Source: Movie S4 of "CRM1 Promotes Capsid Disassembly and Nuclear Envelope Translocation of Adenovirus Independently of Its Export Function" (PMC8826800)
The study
The authors infect human U2OS cells, in interphase or arrested in mitosis, with adenovirus type 5, and test what the nucleus and CRM1 do in the early steps of infection, using the CRM1 inhibitor leptomycin B and CRM1 mutants.

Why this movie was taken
It is the no-virus control for live imaging of infected mitotic cells. U2OS cells stably express TAF-Iβ GFP (green), a cellular factor that binds protein VII on incoming viral genomes and is used to label them as dots. H2B-tdiRFP (blue) marks chromosomes. Cells were synchronized in mitosis with Colcemid. Four panels, left to right: a black panel, presumably the empty virus capsid channel (not labelled); H2B; TAF-Iβ GFP; merge of H2B and GFP. Spinning-disk microscopy, 100x objective; the methods give seven planes 0.3 µm apart every 5 s, but the interval of this file is not stated. Whether leptomycin B was present is not stated. No scale bar or clock.

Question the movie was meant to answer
How is TAF-Iβ GFP distributed in a mitotic cell without virus, and does its pattern change over time?

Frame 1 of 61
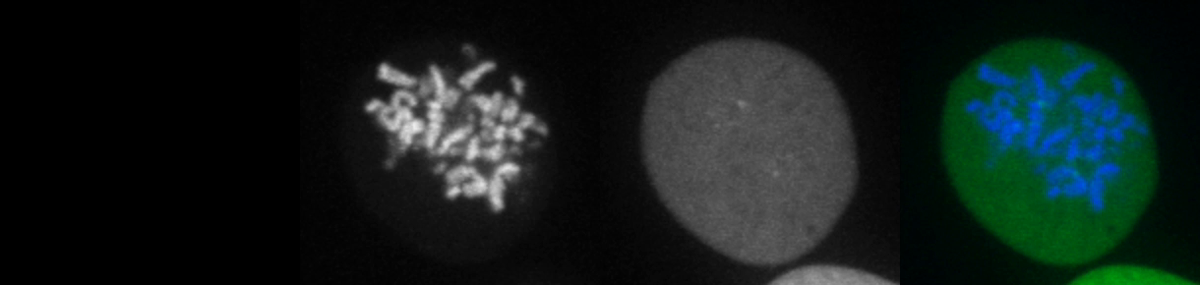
This U2OS cell is held in mitosis, with its nuclear envelope presumably broken down and its nuclear and cytoplasmic contents mixed. Colcemid blocks microtubule polymerization, so chromosomes cannot form a bipolar spindle attachment and the spindle checkpoint keeps the cell from entering anaphase. H2B-tdiRFP fits that arrest: the chromosomes are fully condensed, separate rods and curls, scattered in an off-centre cluster with no metaphase plate, inside a rounded cell.

TAF-Iβ (SET) is a histone chaperone that is mainly nuclear in interphase. Here the GFP fusion fills the whole cell almost evenly, with no outline of the chromosomes, neither coating them nor clearly excluded from them. Most of it therefore behaves like a soluble pool, as expected once the nuclear barrier is gone.

In infected cells, TAF-Iβ gathers on protein VII that coats incoming viral DNA, turning each exposed genome into a dot. This control asks what the pool does without that target. A few faint puncta already stand out within the chromosome region. With no virus added, they cannot be viral genomes; they may be small TAF-Iβ assemblies or sites on or near chromatin, and one frame cannot tell whether they persist. They set the background against which genome dots must be judged.

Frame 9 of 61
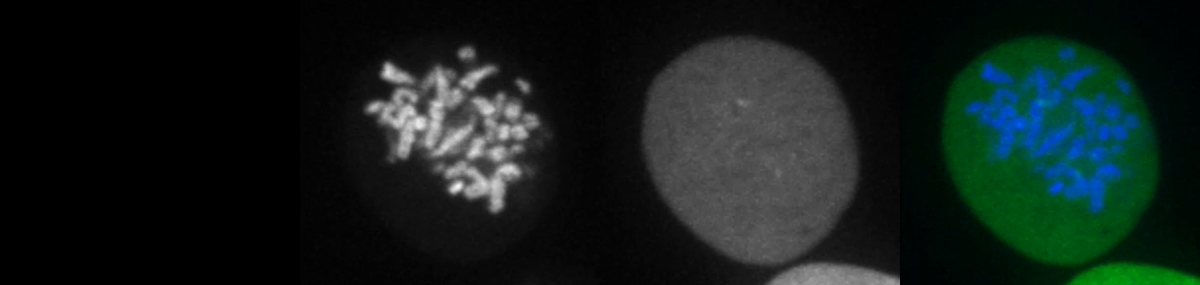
The cell stays arrested, and its chromosomes only jostle. Each rod or curl keeps its neighbours and shifts by about a chromosome width or less, with no congression toward a plate and no sister separation. Some chromosomes, such as a short one at the lower edge of the cluster, brighten as they probably tilt or move into focus. Such small, undirected motion fits chromosomes without working spindle microtubules, moved mainly by thermal and cytoplasmic agitation.

TAF-Iβ also remains a soluble pool, spread evenly through the cell without building up on the chromosomes. The faint puncta seen at the start do persist, however. The brightest lies over chromatin, where the end of a long chromosome meets its neighbour; it flickers and changes shape but stays nearly in place. A weaker one recurs lower in the cluster, and a fainter third on the left. A freely diffusing complex would probably have wandered off, so these assemblies are probably held by something, perhaps the chromosomes they overlie or a centrosome; no marker here can say which. No new dots accumulate.

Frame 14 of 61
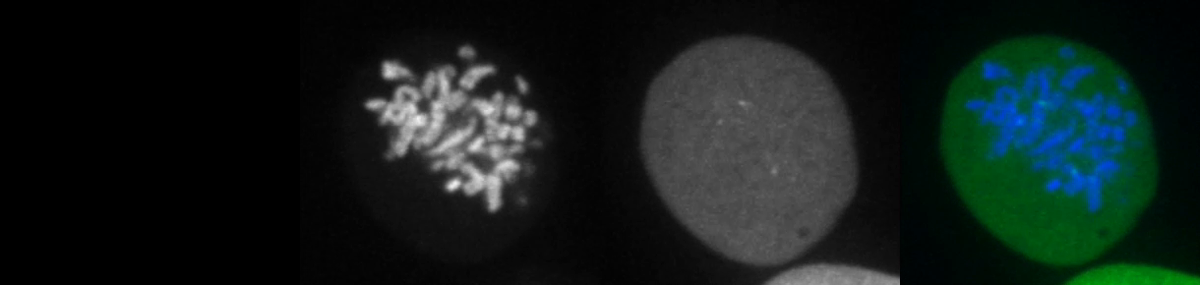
The cell remains arrested. Its chromosomes still jostle in place, and two that overlapped at the top of the cluster now appear as separate rods, more likely from tilting than from any directed movement.

Most TAF-Iβ stays soluble and even, but the faint left punctum has become clear, over the brightest part of the main chromosome mass. The lower one has also become sharper, and the brightest stays over the junction of two chromosomes. All three strengthen together, which suggests that this part of the cluster is moving into better focus rather than that new sites are assembling. Simple bleed-through of H2B is unlikely: the short chromosome at the lower edge is almost as bright as the mass under the left punctum but carries no TAF-Iβ dot, and the strongest TAF-Iβ focus lies over dimmer chromatin. Several foci in the cluster make a centrosome unlikely to explain them all; chromosome-associated sites fit better.

Near the cell edge away from the chromosomes, a small round body, present since the start and faint around frame 9, clearly excludes TAF-Iβ. It is probably a vesicle or vacuole, since the soluble protein cannot enter a membrane-bound lumen.

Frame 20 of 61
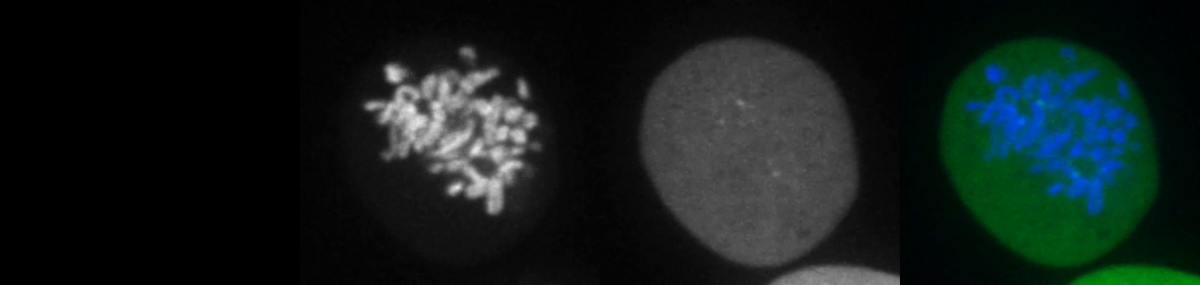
The arrest holds, and the chromosomes still shift only locally. A small chromosome-free gap low in the cluster becomes rounder as its neighbours tilt, while a chromosome at the upper edge goes from wedge-shaped to compact, probably by turning. The bright short chromosome at the lower edge dims again, which supports tilt or focus rather than a real change in H2B.

TAF-Iβ stays dispersed, and the same three puncta keep roughly their places over nearby chromosomes. The lower one sits on a chromosome at the rim of the gap. The brightest stretches into a thin streak, reaches its strongest around frame 19 at nearly half again the surrounding pool, then looks more compact, so it may be a short elongated assembly that reorients or a few foci lying close together. The left one holds steady. Together this favours a few stable, tethered sites over ongoing recruitment.

The round body that excludes TAF-Iβ dims where it lies but does not disappear, as expected of a vesicle shifting slightly in depth.

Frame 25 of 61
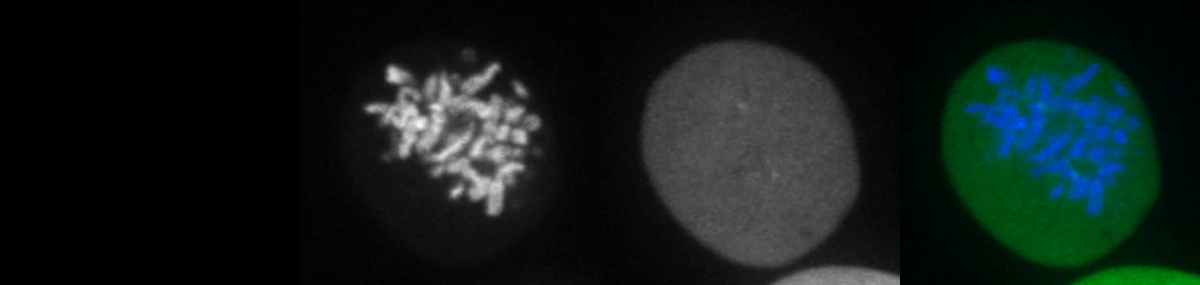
The cell stays arrested, and the chromosomes keep tilting rather than travelling. On the left of the cluster, an overlapping mass resolves into two separate, roughly parallel rods, mostly within the first few frames, and a small gap above them narrows. Meanwhile the isolated chromosome at the top dims, as does material at the lower left margin. Some chromosomes sharpening while others fade suggests slight tilting or depth shifts within the cluster, with no progress toward a plate or sister separation.

TAF-Iβ remains an even, soluble pool. The left punctum is now barely detectable and the brightest weakens to a compact dot, with a low around frame 23, while the lower one keeps its strength at the rim of the gap. Fading on one side only argues against a cell-wide loss of TAF-Iβ or bleaching; because the chromosomes are shifting in depth too, the upper and left sites have probably moved partly out of focus. Still no dots accumulate.

The TAF-Iβ-excluding body remains faintly visible, probably lingering near the focal plane.

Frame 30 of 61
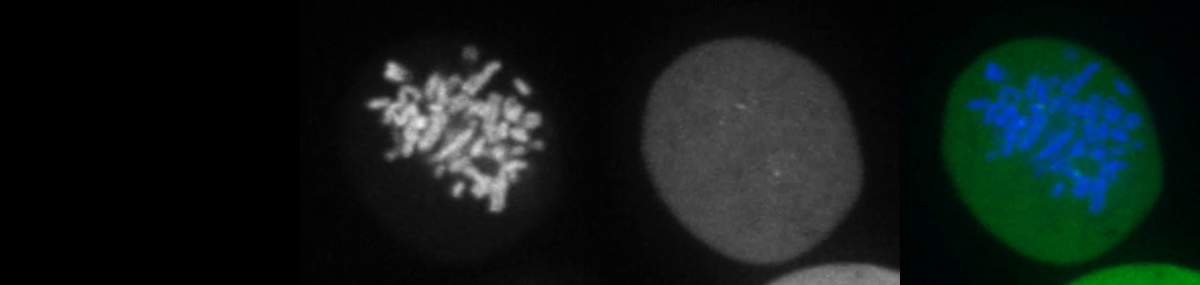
The arrest continues, with chromosomes still tilting in place. The gap low in the cluster opens a little further as the chromosomes bordering it shift, and the rest keep their neighbours, with no congression or sister separation.

TAF-Iβ remains mostly soluble and even, but its sites change appearance again. The brightest regains strength and lengthens from a compact dot into a short streak, with some flicker, over the same chromosome junction. This recurring shape favours an elongated assembly, or closely spaced foci, turning or moving through focus. The left punctum is detectable again at its old position by frame 30, which weakens the idea that it had lost its TAF-Iβ. The lower one reaches its strongest so far at the rim of the widening gap, and a few very weak specks appear nearby; these are close to the noise and cannot yet count as new assemblies.

The TAF-Iβ-excluding body becomes hard to detect by the end, probably because the vesicle is now leaving the focal plane.

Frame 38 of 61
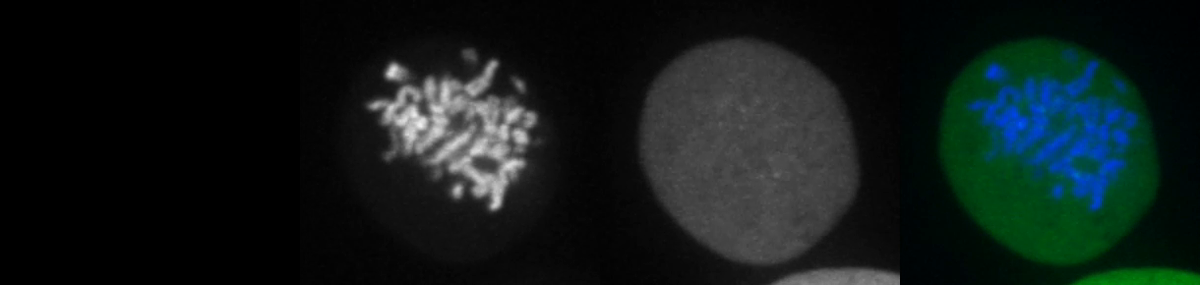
The arrest continues, with chromosomes still turning and shifting in depth within a fixed neighbourhood. The two parallel rods at the top separate more clearly, the gap low in the cluster becomes a flatter, more enclosed oval, and the isolated chromosome at the upper right margin dims late, probably by tilting or leaving focus. None of this amounts to congression or sister separation.

The TAF-Iβ sites now diverge while the soluble pool stays even. All three stand out up to about frame 35. The brightest, first a short streak, then fades to about half and hardly stands out by the end. The lower one remains clear on its chromosome at the rim of the gap, and the left one flickers without vanishing. Loss at one site while another holds cannot come from bleaching of the whole cell, and with part of the cluster changing depth, focal movement is the simpler explanation; a local loss of TAF-Iβ remains possible. Several very weak specks among the chromosomes are too close to the noise to count. Without virus, the cell accumulates no bright, genome-like dots.

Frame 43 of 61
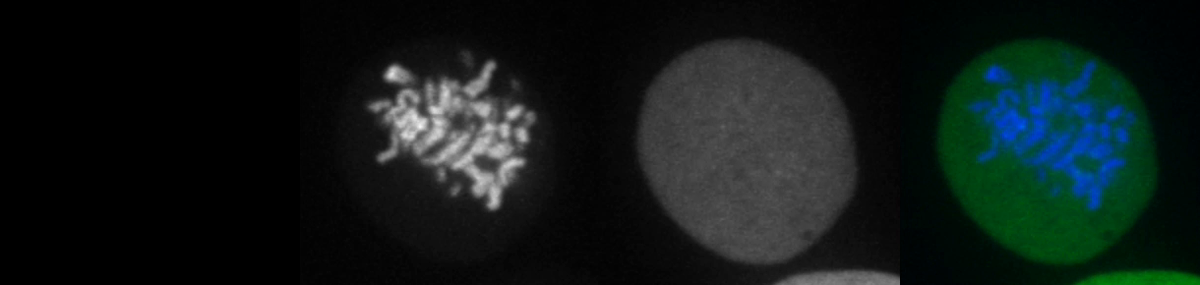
The cell stays arrested, and part of the chromosome cluster changes depth, with no congression or sister separation. Over about two frames, a bent chromosome arm at the lower left of the cluster goes from a faint blur to a sharp, bright rod, while the short chromosome below the cluster and the isolated one at its upper right dim. Opposite changes on different sides suggest that the cluster tilts slightly, as expected of chromosomes not anchored by spindle microtubules.

TAF-Iβ stays soluble and even. The upper focus, formerly the brightest, flickers and sinks into the background by the end, whereas the lower one beside the oval gap remains detectable in every frame and is now the strongest, and the left one is still faintly there. This uneven pattern matches the tilting of the cluster better than bleaching, although the upper site could have lost some TAF-Iβ.

A TAF-Iβ-excluding body becomes distinct again near the cell edge, probably the same vesicle moving back into focus, so its earlier fading need not have been a lasting departure.

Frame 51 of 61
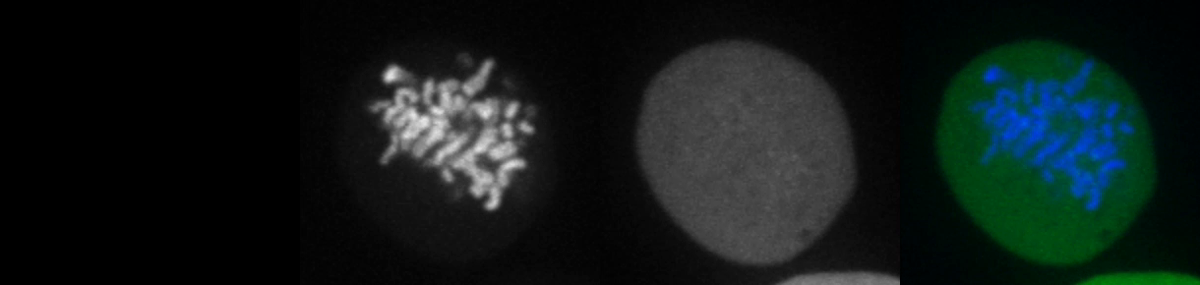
The cell stays arrested, with its chromosomes still turning and changing depth rather than moving toward a plate. On the left of the cluster, a crowded mass resolves gradually into slanted, roughly parallel rods. Meanwhile the bent arm at the lower left loses brightness, and the lower of two small chromosome pieces beneath the cluster fades almost completely while its neighbour stays. The oval gap also narrows as the chromosomes around it shift. Sister separation would need anaphase, so the resolving rods are more likely whole chromosomes coming apart in projection.

TAF-Iβ remains an even, soluble pool, but its strongest remaining site drops out. The lower focus beside the oval gap holds until frame 48, then falls to near background within one frame and stays there. A weaker site across the gap becomes slightly clearer meanwhile, and a faint streak reappears briefly at the upper site. So sudden a fade is not bleaching; it fits a site tilting out of focus with its chromosome, though detachment or disassembly would look the same. Without virus, there is still no net gain of dots.

The TAF-Iβ-excluding body stays near the cell edge, consistent with a lingering vesicle.

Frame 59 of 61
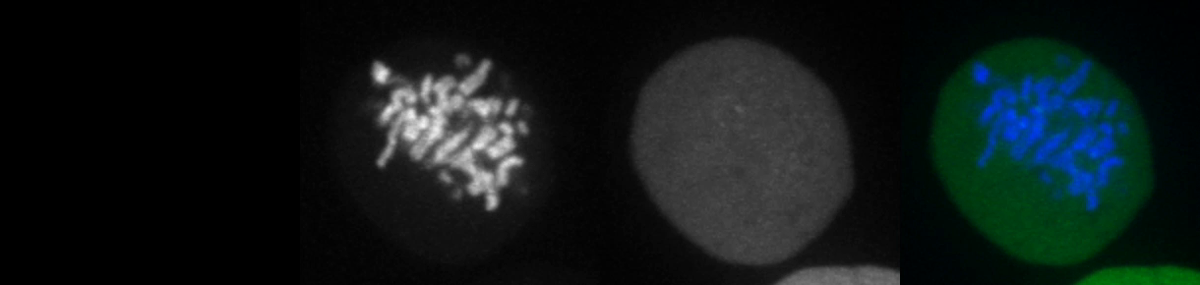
The cell stays arrested, and its chromosomes still move individually without forming a plate or separating sisters. The bright chromosome at the upper left becomes compact, its trailing arm only a faint out-of-focus blur, and its bright end shifts most of a chromosome width away from the cluster. The whole cell and cluster creep the same way but less, and this end was about as far out at the start of the movie before it swung inward. The chromosome is therefore probably pivoting in and out of the focal plane more than travelling. The arm at the lower left sharpens into a longer, thin rod while a faint neighbour above it fades. A dim piece beneath the cluster becomes faintly visible again, which fits its earlier loss being a focus change.

TAF-Iβ remains an even, soluble pool. The upper site returns as a clear streak around frames 54-55, weakens into what may be two close specks, and ends as a small dot. This return argues against its permanent loss. The lower site does not come back, so its fate stays open. No dots accumulate without virus.

The TAF-Iβ-excluding body gradually fades, probably the vesicle leaving focus again.

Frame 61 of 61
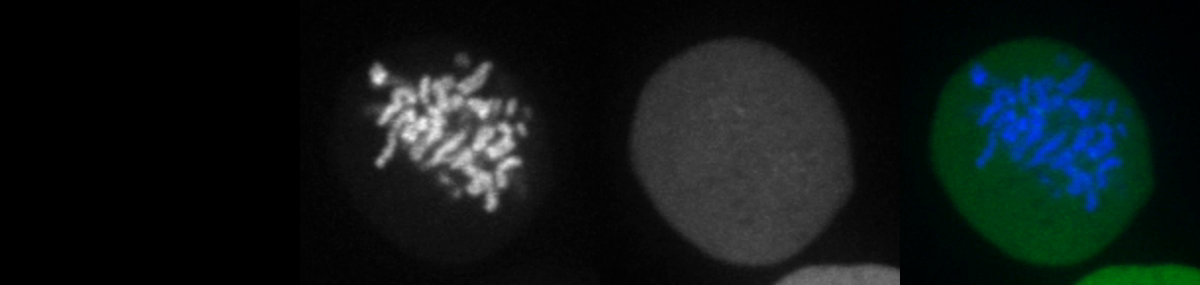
The cell ends the movie still arrested, with little change over these last frames. The chromosomes tilt slightly: one rod at the cluster's centre dims while the slanted rod beside it becomes more distinct, without a plate or sister separation. Faint chromatin still trails from the bright upper-left chromosome, so its arm persists out of focus.

TAF-Iβ remains an even, soluble pool. The upper site, over the junction of two chromosomes, is still a small dot at first, then a faint streak in the same place, so it is still detectable at the end. What holds it there remains unknown. The lower site is still near background, and the TAF-Iβ-excluding body near the cell edge is at most a faint trace.

Across the movie, the uninfected cell keeps TAF-Iβ dispersed, with a few weak, flickering foci and no net gain of dots. Infected cells would therefore need brighter or more numerous dots, ideally matched to virus, to be scored as exposed genomes.

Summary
This U2OS cell stays in Colcemid arrest throughout (frames 1-61; real time unknown). Without working spindle microtubules, its condensed chromosomes form no plate and separate no sisters. They tilt, change depth and jostle locally: parallel rods resolve by frames 25 and 51, a low gap is widest around frames 29-35 and later narrows, and the bright end of one upper-left chromosome swings inward early and outward again by frame 61.

With the nuclear envelope presumably broken down, TAF-Iβ, mainly nuclear in interphase, fills the whole cell as a soluble pool. Its level over chromosomes stays within about 4% of that in chromosome-free cytoplasm. Three foci overlie chromosomes from the first frames. The upper one is strong until about frame 36, fades, and partly returns at frames 54-61. The lower one is clear until frame 48, then drops within one frame and stays near background. The left one peaks at frames 10-20. A fourth, across the gap from the lower one, stays weak. Because the sites change separately while the cluster tilts, movement through focus explains them better than bleaching, although the lower site's fate is open. A TAF-Iβ-excluding body, probably a vesicle, is present from frame 1 and fades and returns near the cell edge.

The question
In this uninfected mitotic cell, TAF-Iβ is dispersed almost evenly through the cell, with no chromosome-shaped pattern (frames 1, 20, 30, 51, 61). That distribution does not change; the whole pool dims by roughly 15-20%, as does the neighbouring cell, so bleaching is likely. Only a few foci vary, with about one to four standing out at any time and no net accumulation. In the paper's companion movies S2 and S3, where cells carry capsid dots, TAF-Iβ dots are more numerous by the end.

The movie answers clearly for the overall distribution, but only partly for the foci, because focus and noise limit their tracking. It shows one cell well, has no stated time interval, and leaves leptomycin B treatment unstated. The foci mean that a dot alone is not proof of a viral genome: the brightest here is as strong as some dots in those movies.

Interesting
1. A few TAF-Iβ foci recur at fixed sites on chromosomes without virus, and the upper one is sometimes streak-like. In other cells GFP-SET was seen at inner centromeres as well as in the non-chromatin pool in early mitosis (PMC6446833), but every chromosome has a centromere and only three or four sites show here. Special chromosomal sites, small aggregates or, for one of them, a centrosome remain possible. Persistence is fairly certain, identity is not. Staining for centromeres and pericentrin, together with endogenous TAF-Iβ, would separate these; FRAP would test exchange.

2. TAF-Iβ is not excluded from the dense chromosomes here, whereas in the S2 cell it is about a quarter lower over chromosomes than in the cytoplasm, and in S3 slightly lower. Weak histone binding might offset exclusion here, or looser chromosomes and out-of-focus signal could hide it; image processing may also differ, so confidence is low. Compare with free GFP and a histone-binding mutant in single optical sections, and measure mobility by FCS.

3. The lower TAF-Iβ focus is lost between frames 48 and 49 and does not return, while a weaker site across the gap persists. I moderately favour its chromosome tilting out of focus, because neighbouring chromosomes also change depth; detachment or disassembly is the alternative. Full three-dimensional stacks with a kinetochore marker would follow the site through depth and decide between them.

